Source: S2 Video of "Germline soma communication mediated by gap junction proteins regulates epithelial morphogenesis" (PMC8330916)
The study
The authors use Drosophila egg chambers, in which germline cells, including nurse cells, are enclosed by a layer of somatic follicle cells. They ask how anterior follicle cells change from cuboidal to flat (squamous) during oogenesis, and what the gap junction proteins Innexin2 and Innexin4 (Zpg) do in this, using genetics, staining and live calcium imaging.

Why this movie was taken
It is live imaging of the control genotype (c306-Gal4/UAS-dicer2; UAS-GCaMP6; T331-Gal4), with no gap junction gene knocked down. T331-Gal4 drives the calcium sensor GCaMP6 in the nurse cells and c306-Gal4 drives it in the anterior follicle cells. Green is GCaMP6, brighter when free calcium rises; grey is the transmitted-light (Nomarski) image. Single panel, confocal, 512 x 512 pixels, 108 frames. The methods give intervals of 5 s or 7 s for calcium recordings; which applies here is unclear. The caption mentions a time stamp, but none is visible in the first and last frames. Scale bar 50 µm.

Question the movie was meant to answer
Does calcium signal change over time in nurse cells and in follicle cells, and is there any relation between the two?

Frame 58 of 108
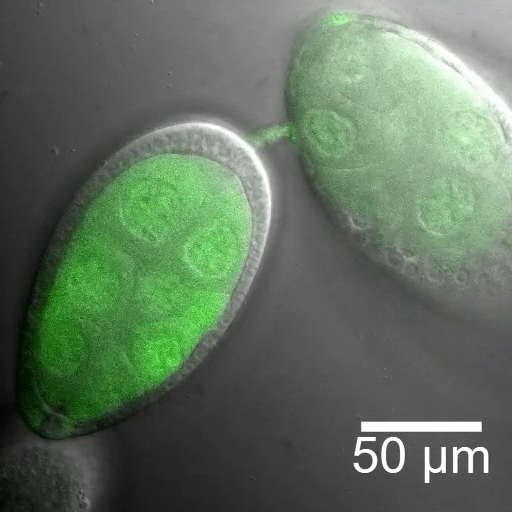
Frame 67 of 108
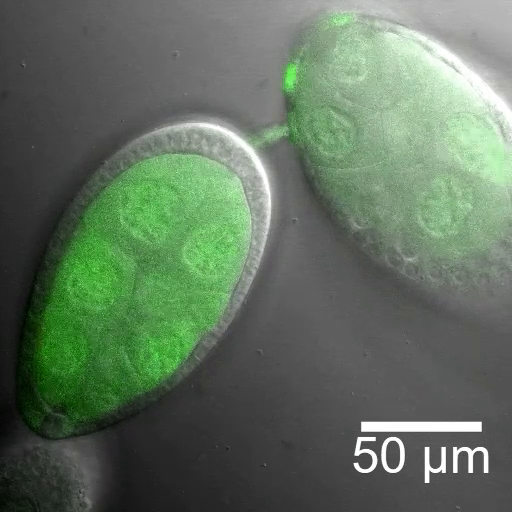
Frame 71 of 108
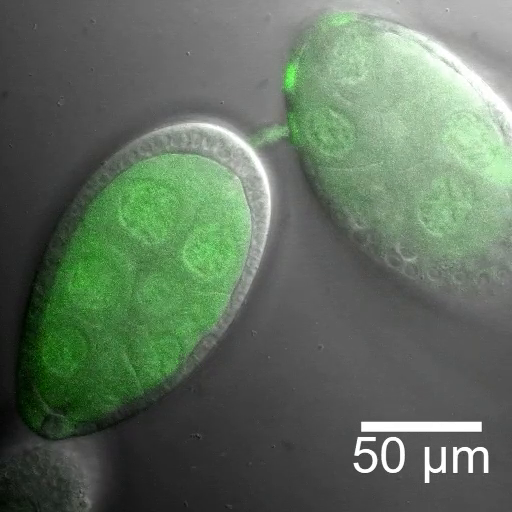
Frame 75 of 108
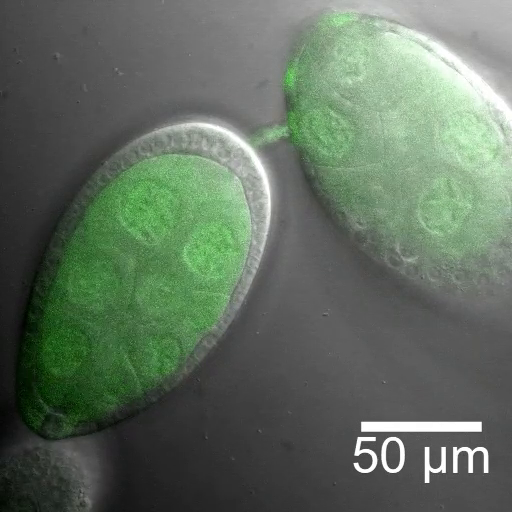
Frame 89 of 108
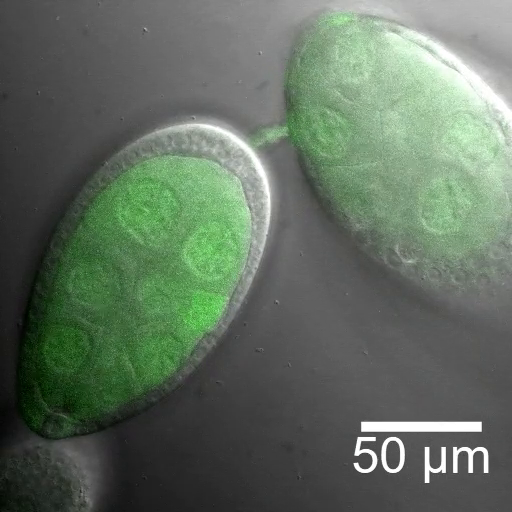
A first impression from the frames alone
A follicle-cell transient precedes a slow nurse-cell climb, then both tissues surge and fall together. Seen: one rim cell fires at 65 and stays high until the low 70s. The rim strip by the stalk and the nurse cell beneath creep up from about 66 while other nurse cells do not. At 79-83 this nurse cell surges, strongest on its outer side, and the same rim cell re-brightens and drops with it. Established: in other work, germline Zpg and somatic Inx2 can form soma-germline gap junctions. Inference: a messenger such as IP3 may pass slowly from soma to germline until the nurse cell discharges, and the discharge may feed back on the follicle cell. This is a different relation from simple synchrony, with slow priming followed by a joint discharge. It is one episode, and follicle flares at 6, 55 and 102 had no nurse-cell response.

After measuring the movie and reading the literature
Follicle-cell calcium flash before nurse-cell rise: already reported
Once in one fly egg chamber, a covering cell lit up with calcium just before the germline cell beneath slowly brightened and both then flashed together; the source paper already shows and describes this same event.

The event is real but single, and it is already in the source paper.

Seen. In the older chamber four isolated follicle flares occur (frames 5-6, 55, 65, 102), and one of the four, at 65, is followed by a nurse-cell climb. That follicle cell goes from 18 to 93 units and stays near 120 until the low 70s. From 66 the strip by the stalk and the nurse cell beneath rise; the nurse cell's outer cytoplasm goes from 36 to 59 by 79 and its nucleus from 44 to 53, against noise of about 0.8. The rise moves inward. At 80-82 the nurse cell surges to 105, the same follicle cell re-brightens from 48 to 80, and both fall by 85.

Checked. The chamber does not drift. A 60-unit flare of the strip at 55-57 changed the adjacent nurse cell by 0.4, so light spread does not make this climb. Compression refresh shifts the outer cytoplasm by 4-6 units at 31 and 91, so the size of the climb is uncertain, but its start is not a refresh frame. The glow just under the flaring cell follows that cell and is probably spread. At the surge some rim light comes from the nurse cell.

Against the priming idea. Flares at 55 and 102, directly over this nurse cell, left it unchanged for at least 8 frames. Another nurse cell brightened at 66 too. By shifting, one onset match arises in 18% of cases and both in 0.9%, with events picked after viewing; a trace-based test ranked zero lag only seventh of 107. In S3, 3 of 3 joint events start in the same frame with no slow lead. Nurse cells elsewhere also ramp slowly.

Untested. Cause, direction and messenger. In zpg RNAi, 0 of 3 follicle flares had a nurse-cell answer, but that germline has lost its basal signal, so this is not a clean negative. S4 has no sensor in follicle cells. Coupling through junctions remains the leading reading at about 40%, for this episode only.

In print. Fig 8A4-A5 shows these same cells at 550 and 655 s. Its legend says follicle flux precedes gradual build-up in the neighbouring nurse cell, from the follicle side inward, and this movie's caption says follicle flux potentiates nurse-cell build-up. Fig 9 draws two-way exchange. Only the ramp-then-surge shape and the shared fall are left over, from one event, so the score is low.

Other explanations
1. Independent nurse-cell ramp and surge, with the flare at 65 coincident (about 30%). For: 1 of 4 flares; ramps over about 10-15 frames in other nurse cells of S2 and S4; 18% by shifting for one match; another nurse cell also rose at 66. Against: both onsets match (0.9%, post hoc). Cause untested.
2. Shared source out of the imaged plane, such as follicle cells above the section or a wave already in the nurse cell (about 25%). For: strip and cortex rise in the same frame; single plane; one methods passage gives a 3.5 AU pinhole. Against: the surge includes the nurse-cell nucleus region. Needs z-stacks.
3. Light spread, drift or compression for the whole creep (about 5%). Against: +0.4 beneath a +60 strip flare, no drift, onset away from refresh frames. For: refresh steps of 4-6 units and the glow under the rim cell show that both affect the size.

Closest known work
Nearest: PMC8330916 (source; opened): same chamber, cells, event and reading. Left over: traces, the two-phase shape and the joint fall, for one event.
PMC5256874 (opened, passages): Inx2-dependent calcium waves between follicle cells; suggests nurse cells may start them; no germline sensor seen in the passages read.
PMC2631599 (opened, passages): Inx2 and Inx4 close together at the germline-soma border; dye passes from oocyte to follicle cells; no calcium imaging seen there.
PMC11864552 (opened, passages): germline growth needs Inx4 and Inx2; cites follicle-germline calcium exchange as already shown; no such imaging seen there.

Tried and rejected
Light spread as the cause of the whole creep: rejected, kept for tissue under the rim cell. Drift: rejected. Compression refresh: rejected for onset, kept as a size error. Repeat in S3: no slow lead, 3 of 3 at zero lag, with the anterior nurse cell at display ceiling in 18% of frames. S4 as negative control: cannot test. Younger chamber of S2: two boxes placed on its anterior follicle layer gave no usable signal. Slow ramps unique to this nurse cell: rejected.

